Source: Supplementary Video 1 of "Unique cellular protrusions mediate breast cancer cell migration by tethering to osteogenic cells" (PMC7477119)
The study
The authors culture breast cancer cells alone or with bone-forming (osteogenic) cells such as osteoblasts, and use live imaging, electron microscopy and migration assays to study the movement of the cancer cells.

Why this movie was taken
It belongs to the two-chamber migration assay. MCF-7 human breast cancer cells, fluorescently labelled (red), start in an Ibidi silicone insert whose walls can be removed so that cells may leave their starting area. The caption names only MCF-7, so this appears to be the culture without osteoblasts; some cells look unlabelled, and the caption does not explain this. Single panel, fluorescence over a transmitted-light image, probably from the Incucyte S3. The vertical bands in the first frame carry no label. The caption gives one image every 45 min (the methods say hourly); the printed clock runs from 0 to 2 d 0 h 23 min. Scale bar 400 µm; field 1.75 x 1.29 mm.

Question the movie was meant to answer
Over about two days, do MCF-7 cells move out of their starting area, and if so how many and how far?

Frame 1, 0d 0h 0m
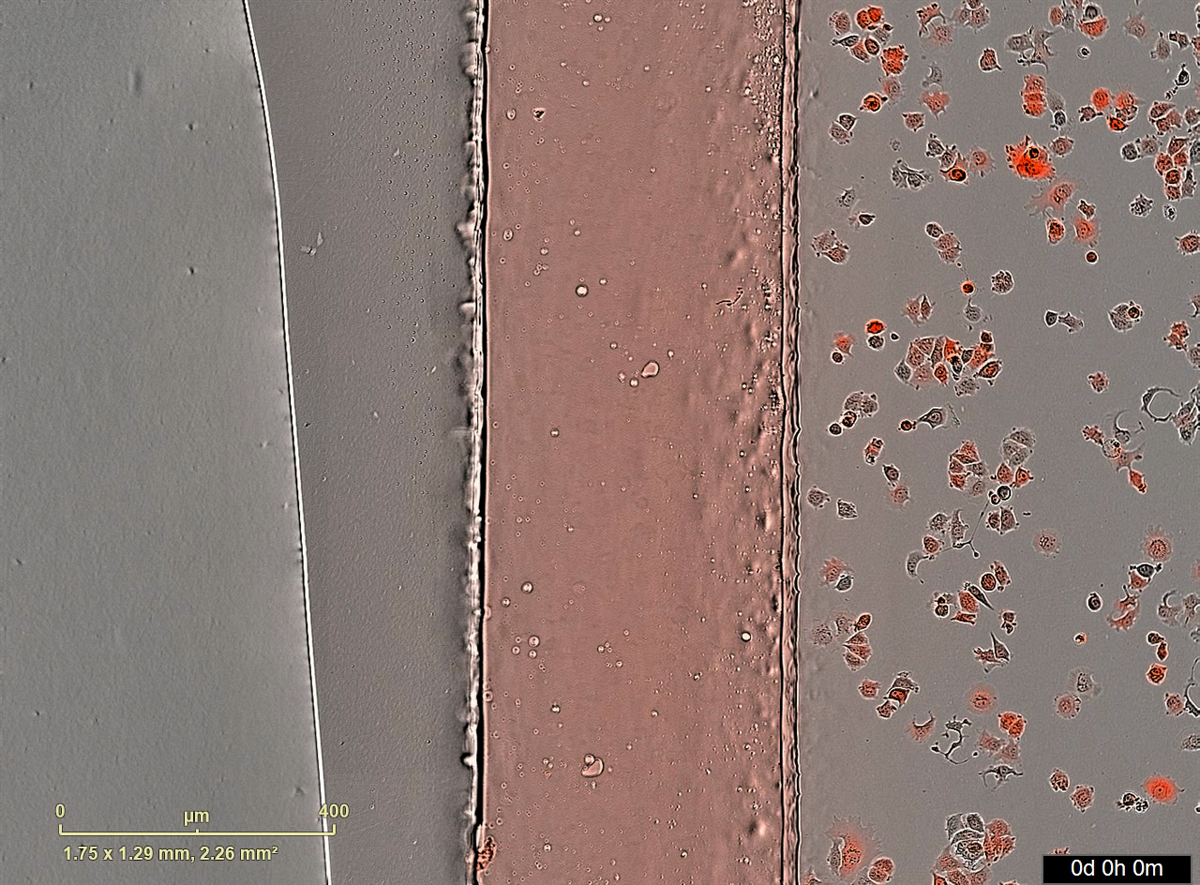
MCF-7 cells are luminal, oestrogen-receptor-positive breast cancer cells. In other work they keep E-cadherin junctions, grow as cohesive epithelial islands and migrate weakly unless stimulated. To leave such an island, a cell must push out actin-driven protrusions, grip the substrate, loosen its junctions and pull its rear free. The assay asks whether they do this with open space beside them and, apparently, no osteoblasts to supply cues. Division matters too, because a growing population can also push its edge outward.

At the start the cells are attached but sparse, as singles, pairs and small islands whose members press together along shared borders, consistent with retained adhesion. Many have spread with spiky margins, and a few are crescent-shaped or trail thin processes, so the cytoskeleton is probably active, though one frame cannot show movement. Compact round cells could be dividing, dying or not yet spread. Label varies widely between cells, so faint ones may be weakly labelled MCF-7 and must be counted too.

The population stops short of a band about 450 µm wide, probably the silicone wall or its footprint, whose diffuse signal is not cellular. Beyond it the surface is essentially cell-free, except for one small labelled body at the band's far edge, possibly a stray cell or debris.

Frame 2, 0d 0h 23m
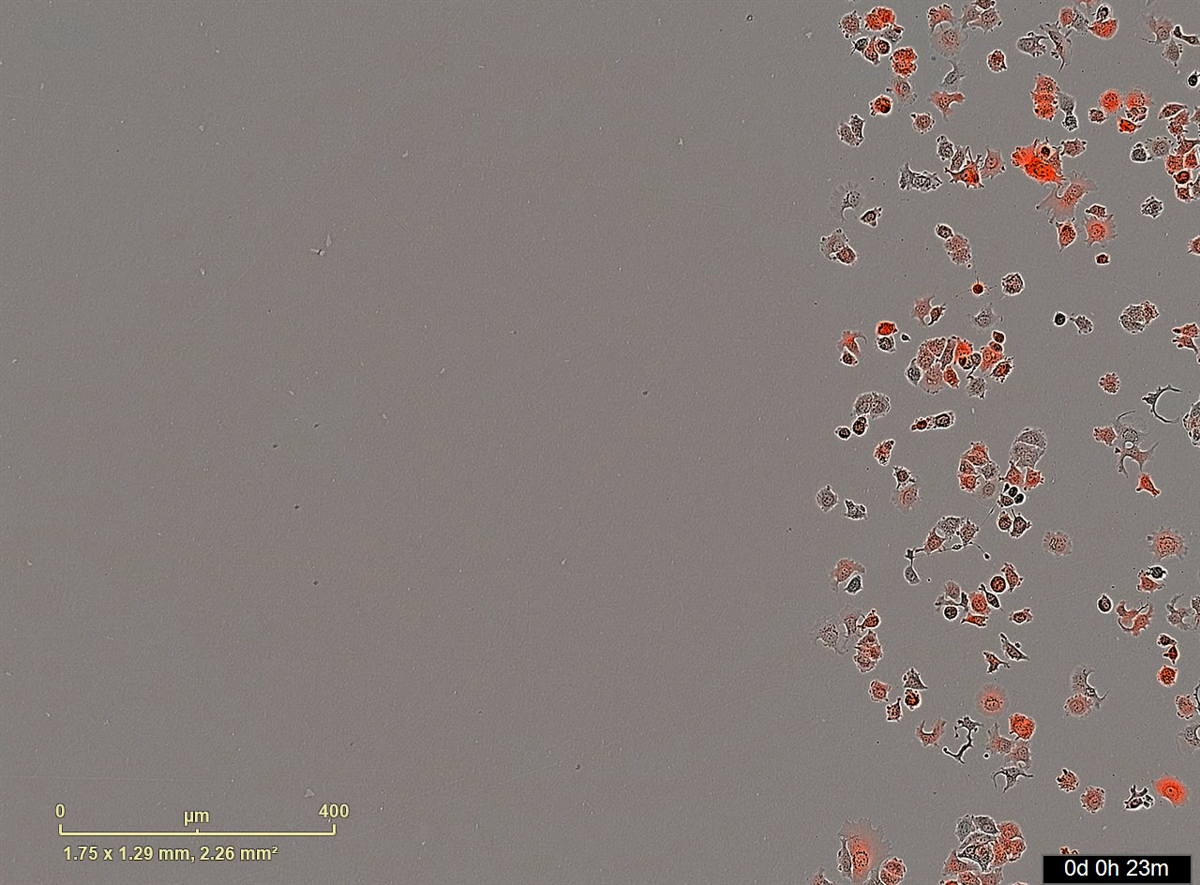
The open surface is now available to the MCF-7 cells, but they have not begun to leave. The whole band has gone, so it was the silicone wall itself rather than a footprint. The small labelled body at its far edge went with it, so it was probably stuck to the insert and was not an early migrant. About 1.2 mm of cell-free substrate now lies beside the population.

The front cells keep their positions relative to the neighbours behind them, and the slight common displacement of all cells is a field shift, not migration. The islands also survive intact, so their attachments to the substrate and to each other withstood the wall's removal. Individual outlines do change: a few crescent-shaped or tailed cells have altered their processes, consistent with actin remodelling and contraction in place, perhaps partly a response to handling. Twenty-three minutes is short for slow epithelial cells, so this is the baseline for measuring escape.

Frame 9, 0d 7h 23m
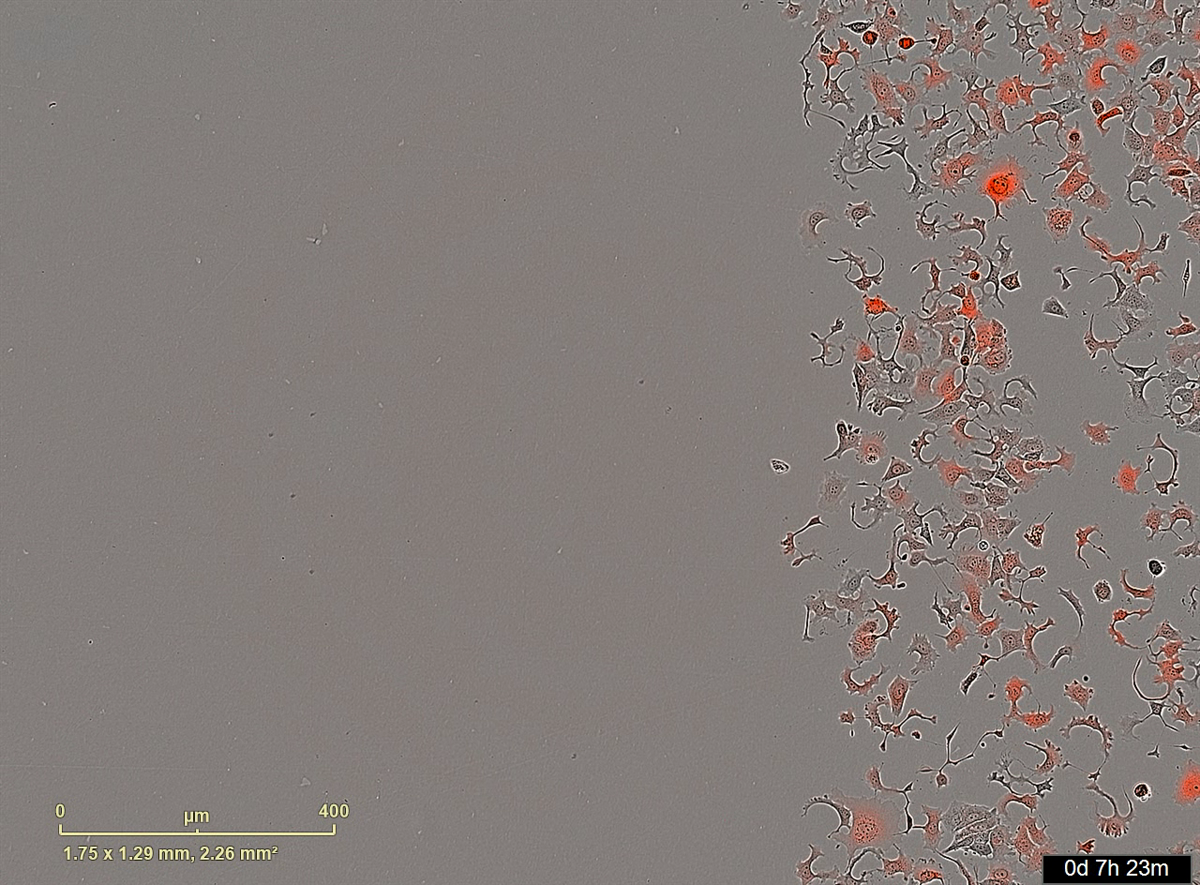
The MCF-7 cells have become active, spreading and remodelling within their own territory, but they have hardly invaded the open surface. Most compact cells flatten within two or three hours, so many were probably still spreading rather than dividing or dying. The ground they cover rises by more than half in about six hours, while few cells round up to divide. Islands loosen at their edges into arched cells with thin processes, as actin-driven protrusion and uneven rear retraction would produce, though some labelled cells stay packed together.

The most strongly labelled cell fans out, stretches long arms, then draws them in and settles as a broad rounded cell roughly 65 µm from its start. The machinery for movement therefore works, but turning and contacts probably limit net travel.

One leader throws an arched process about 70 µm outward by 2h 23min and has largely withdrawn it by 4h 23min; the edge as a whole gains only about 30 µm. The small body ahead of the front appears by 1 h 23 min and stays put, so it probably settled there. More faint or unlabelled cells are now evident, and label per unit of cell area falls as the cells flatten, so thinning explains much of this; arrivals from the rear and some division could contribute, and the identity of the faintest cells remains unresolved.

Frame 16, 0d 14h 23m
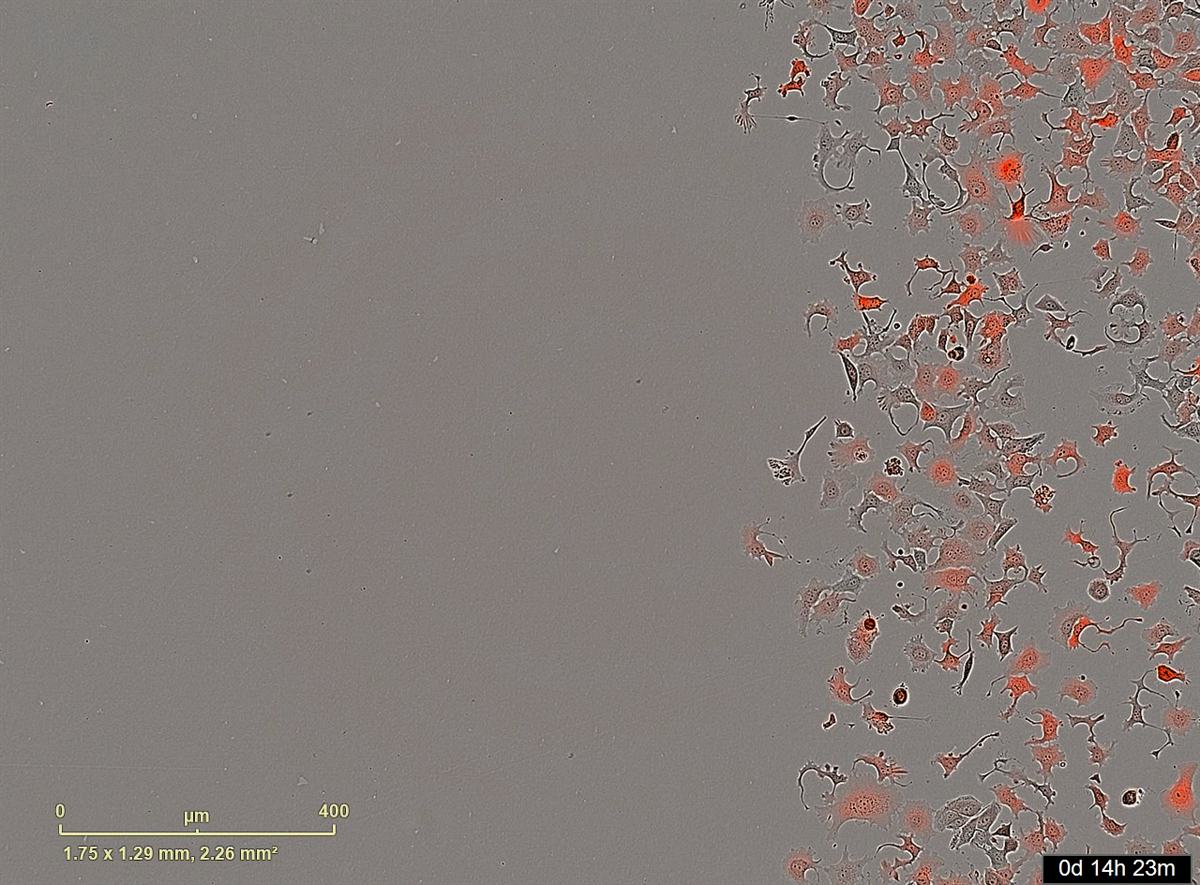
The MCF-7 population is now turning over as well as moving, with division, stressed or dying cells and a few short forays into the open surface. The most strongly labelled cell pulls in its margins at 8 h 23 min, rounds up at 9 h 23 min, is a close pair an hour later and two bright, spread cells by 11 h 23 min. This is almost certainly mitosis, with grip rebuilt within an hour or so. A labelled cell near the front rounds and becomes a close pair an hour later, probably a second division. Elsewhere one cell breaks into dark pieces and another begins blebbing and keeps on, suggesting apoptosis or severe stress; a third is packed with bright vacuoles but still attached and extending processes.

Individual leaders gain roughly 50-80 µm, while most of the front barely advances. One leaves its neighbours, trails a long process as if its rear releases slowly, and by 14 h 23 min covers the small settled body, perhaps sticking to it or engulfing it. About 1.1 mm stays empty, so motile cells exist, but few keep going outward, and divisions at the edge could add to their number.

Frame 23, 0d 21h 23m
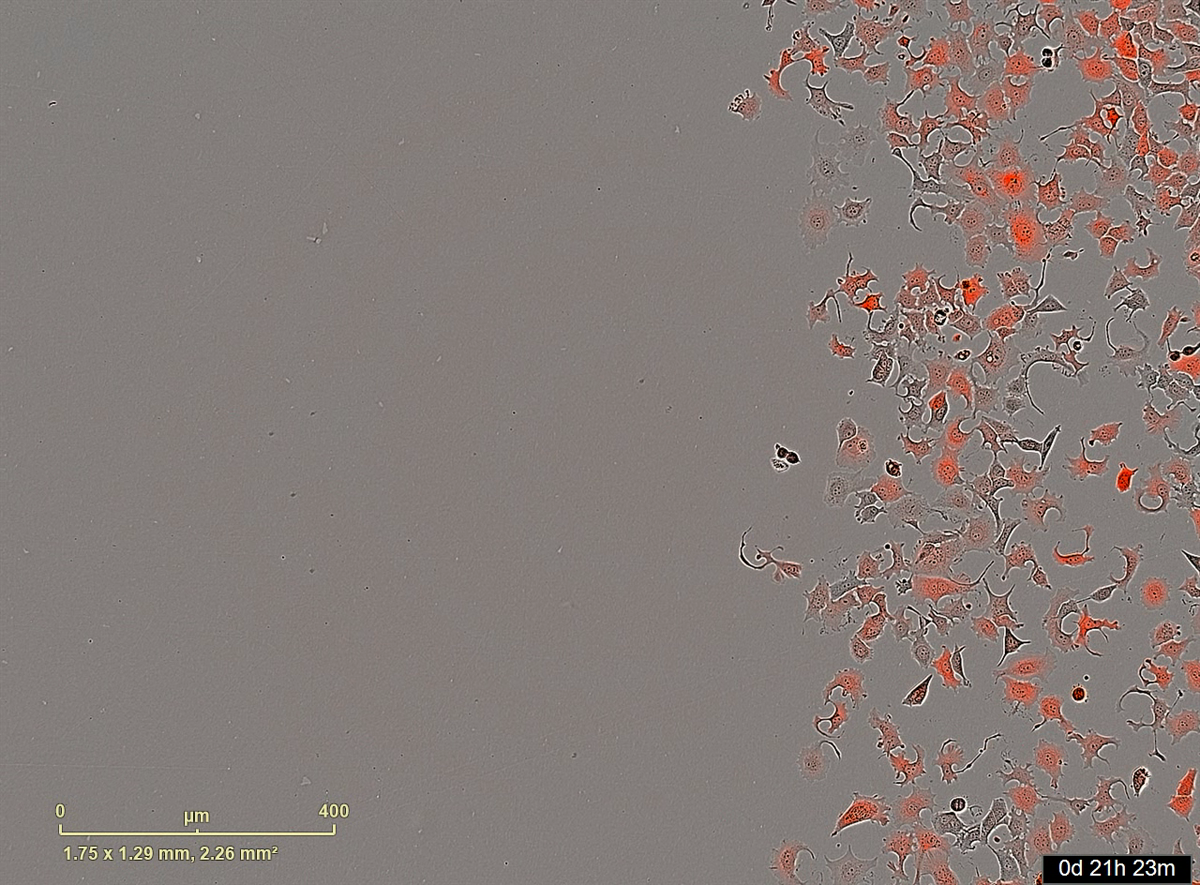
The MCF-7 population is remodelling and dividing at its edge without gaining ground. The leader that had reached the small settled body stretches out branching arms, draws itself together, rounds by 20 h 23 min and forms a dark, close pair an hour later, probably mitosis. Rounding to divide dismantles most protrusions and grip, so it would interrupt travel while adding a cell outside the main front. The settled body reappears beside the pair, so the leader had covered it without taking it in.

Another leader shifts its body roughly 40 µm back toward the population while a curled process stays attached on the outer side, suggesting contraction and slow detachment rather than persistent polarity. The uppermost leader loses its long rear process but barely advances. About 1.06 mm remains empty.

Other dark round pairs behind the front suggest continued division. The heavily vacuolated cell loses most of its vacuoles and spreads flat by 20 h 23 min, so it was stressed rather than dying, whereas the blebbing cell never flattens. The label is also building up: one faint front cell is nearly twice as bright as at 7 h without shrinking, while a fluorescent fragment stays constant. Reporter accumulation is the likely reason, and it means some cells that looked unlabelled are MCF-7.

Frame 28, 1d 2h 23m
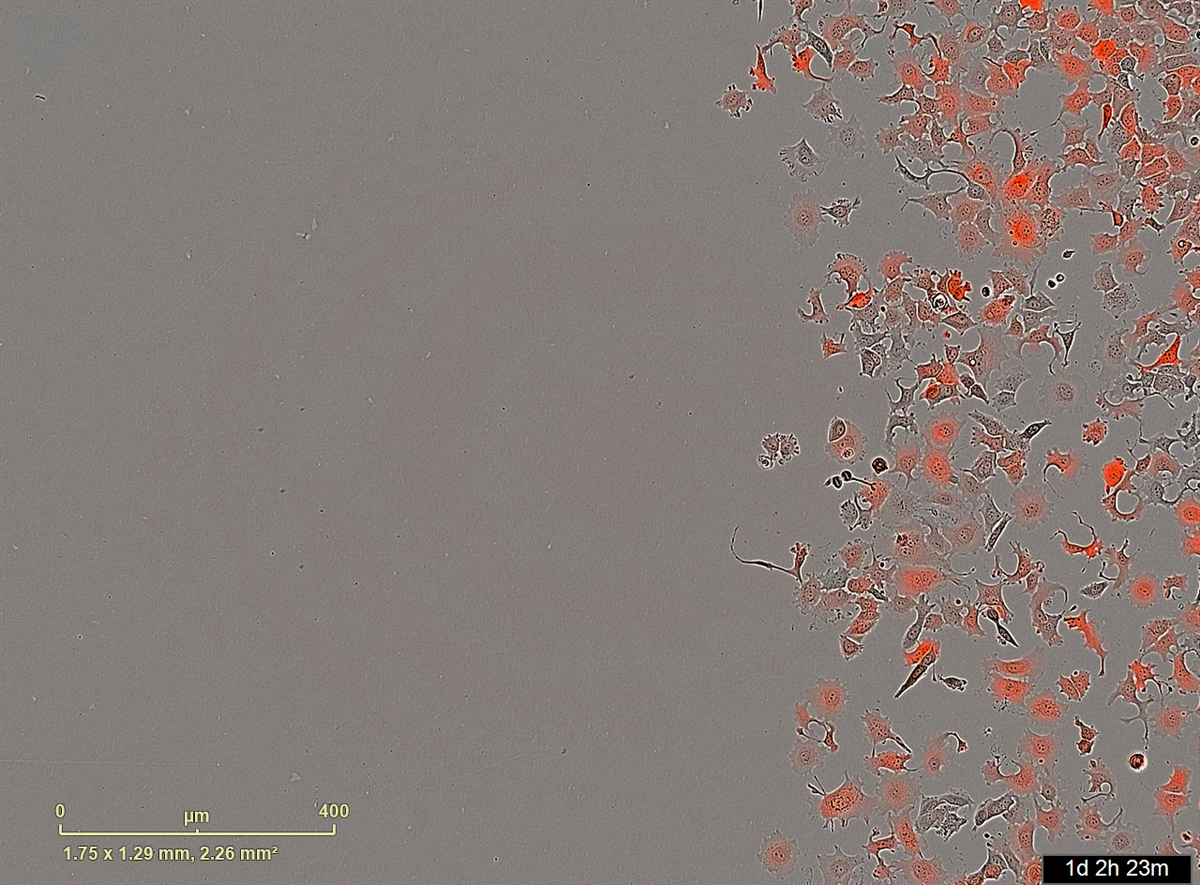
The MCF-7 cells keep adding neighbours, while the front stays where it was. The dark pair ahead of the front flattens into small, ruffled cells within an hour, which strengthens the reading of mitosis. These cells regain their grip but stay clustered for the next four hours, so division has seeded an outpost without restarting migration. Behind the front, a round labelled cell cleaves and its daughters spread side by side, and other round cells become pairs. One cell stays round throughout, longer than a normal mitosis usually lasts, so it may be arrested, dying or poorly attached.

The leader with the curled process retreats roughly another 35 µm and reaches the main population. Its outer tip stays anchored while the process straightens, probably under actomyosin tension, so the leader's adhesion is intact but its net movement is inward. The uppermost leader remains in place despite reshaping, and about 1.06 mm of substrate is still empty.

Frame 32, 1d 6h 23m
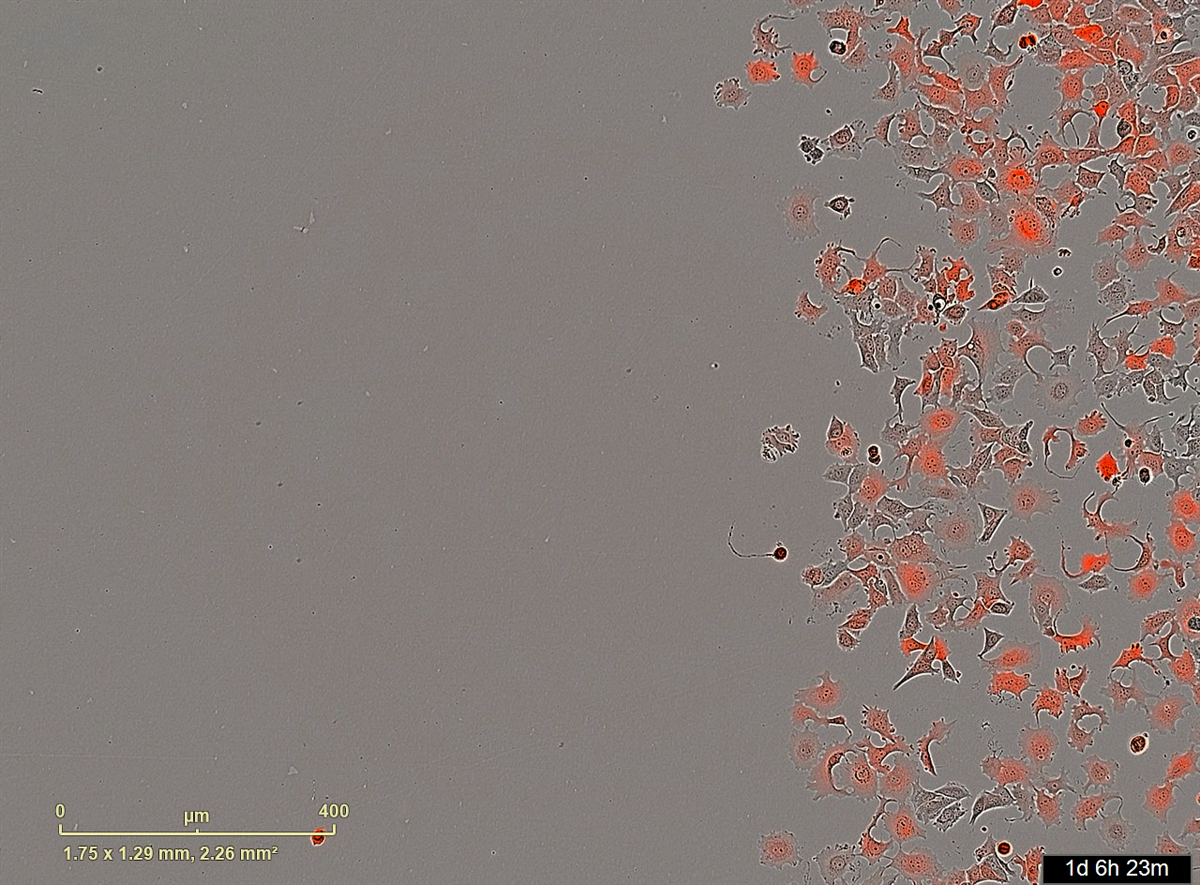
The MCF-7 population is still multiplying at its edge rather than advancing, and the leader with the outer anchor has reversed. It peels off its neighbours, elongates along its long process, then within the last hour its body moves about 60 µm outward and rounds up, still tethered to the anchored tip. Such a shift suggests that the inner grip failed and the taut process pulled the body out, by recoil and probably actomyosin contraction, rather than crawling. Rounding could mean mitosis, or detachment before death.

Near the front, a labelled cell rounds by 1d 3h 23min, is a pair an hour later and two spread daughters by 5h 23min, so its adhesions are rebuilt promptly. Another front cell rounds, shows a dark bar that is probably a metaphase plate, and becomes a clustered pair within the next hour. A long-rounded cell, which blebbed for hours before, now looks two-lobed, from delayed division or fragmentation.

A compact labelled body appears abruptly about 0.6 mm ahead at 4h 23min and stays put; it was probably carried there in the medium and should not count as migration. The uppermost leader and the outpost hold their places.

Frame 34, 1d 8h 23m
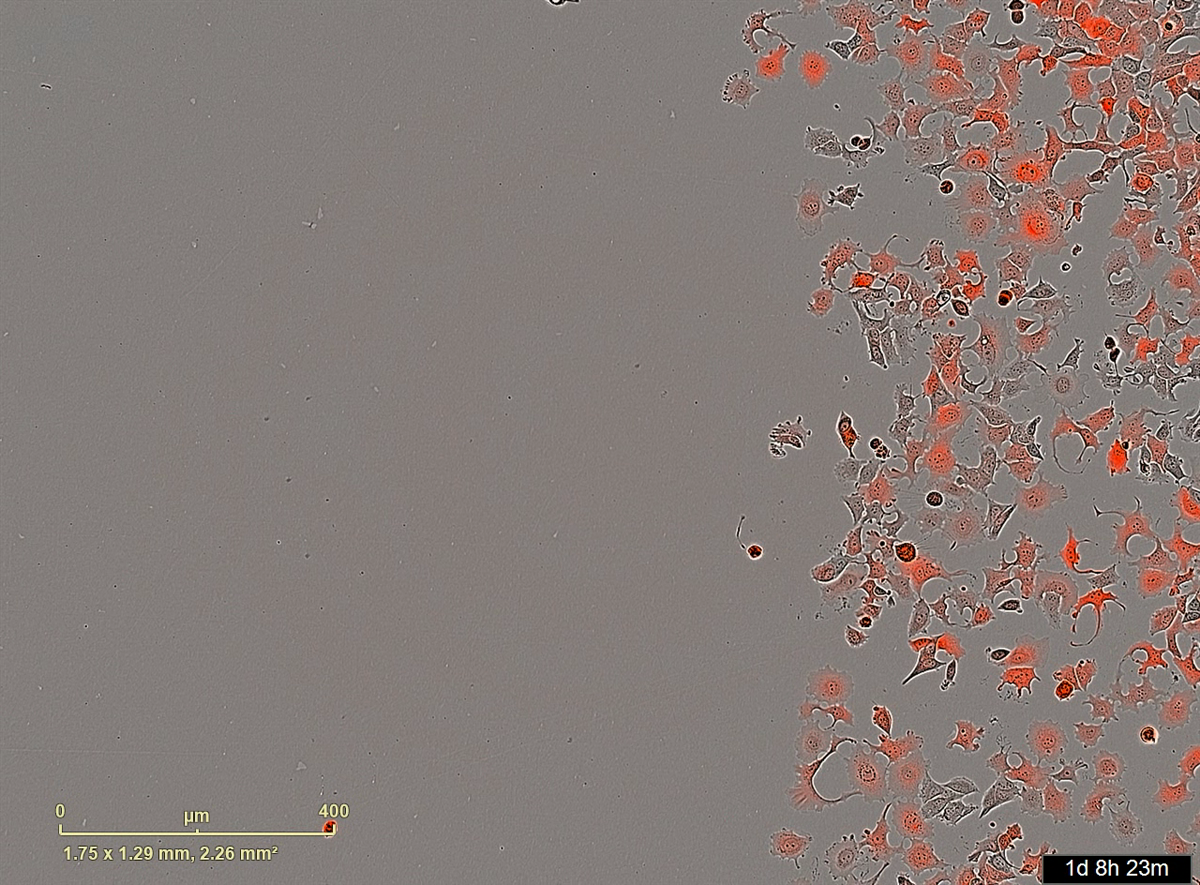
The MCF-7 population is putting its activity into division, while its only clear outward displacement is one tethered cell drawing itself toward its anchor. The round cell moves about another 45 µm outward by 1d 7h 23min, then nearly stops as its process shortens and the tip stays fixed. Movement over hours outlasts elastic recoil, so actomyosin pulling or stepwise detachment probably contributes. The cell is still undivided, so mitosis and loss of adhesion both remain possible.

At the front, one compact cell becomes a dark pair that flattens within the next hour. Near it a spread cell rounds, then forms a close pair, while the earlier clustered pair beside it flattens into two daughters with a shared border. Farther back, two spread cells retract into balls, one leaving thin retraction fibres, as expected before mitosis, and a labelled cell rounds and then shows a band across its middle, probably a metaphase plate. The uppermost leader and the outpost hold position, so new cells are filling the edge without pushing it outward.

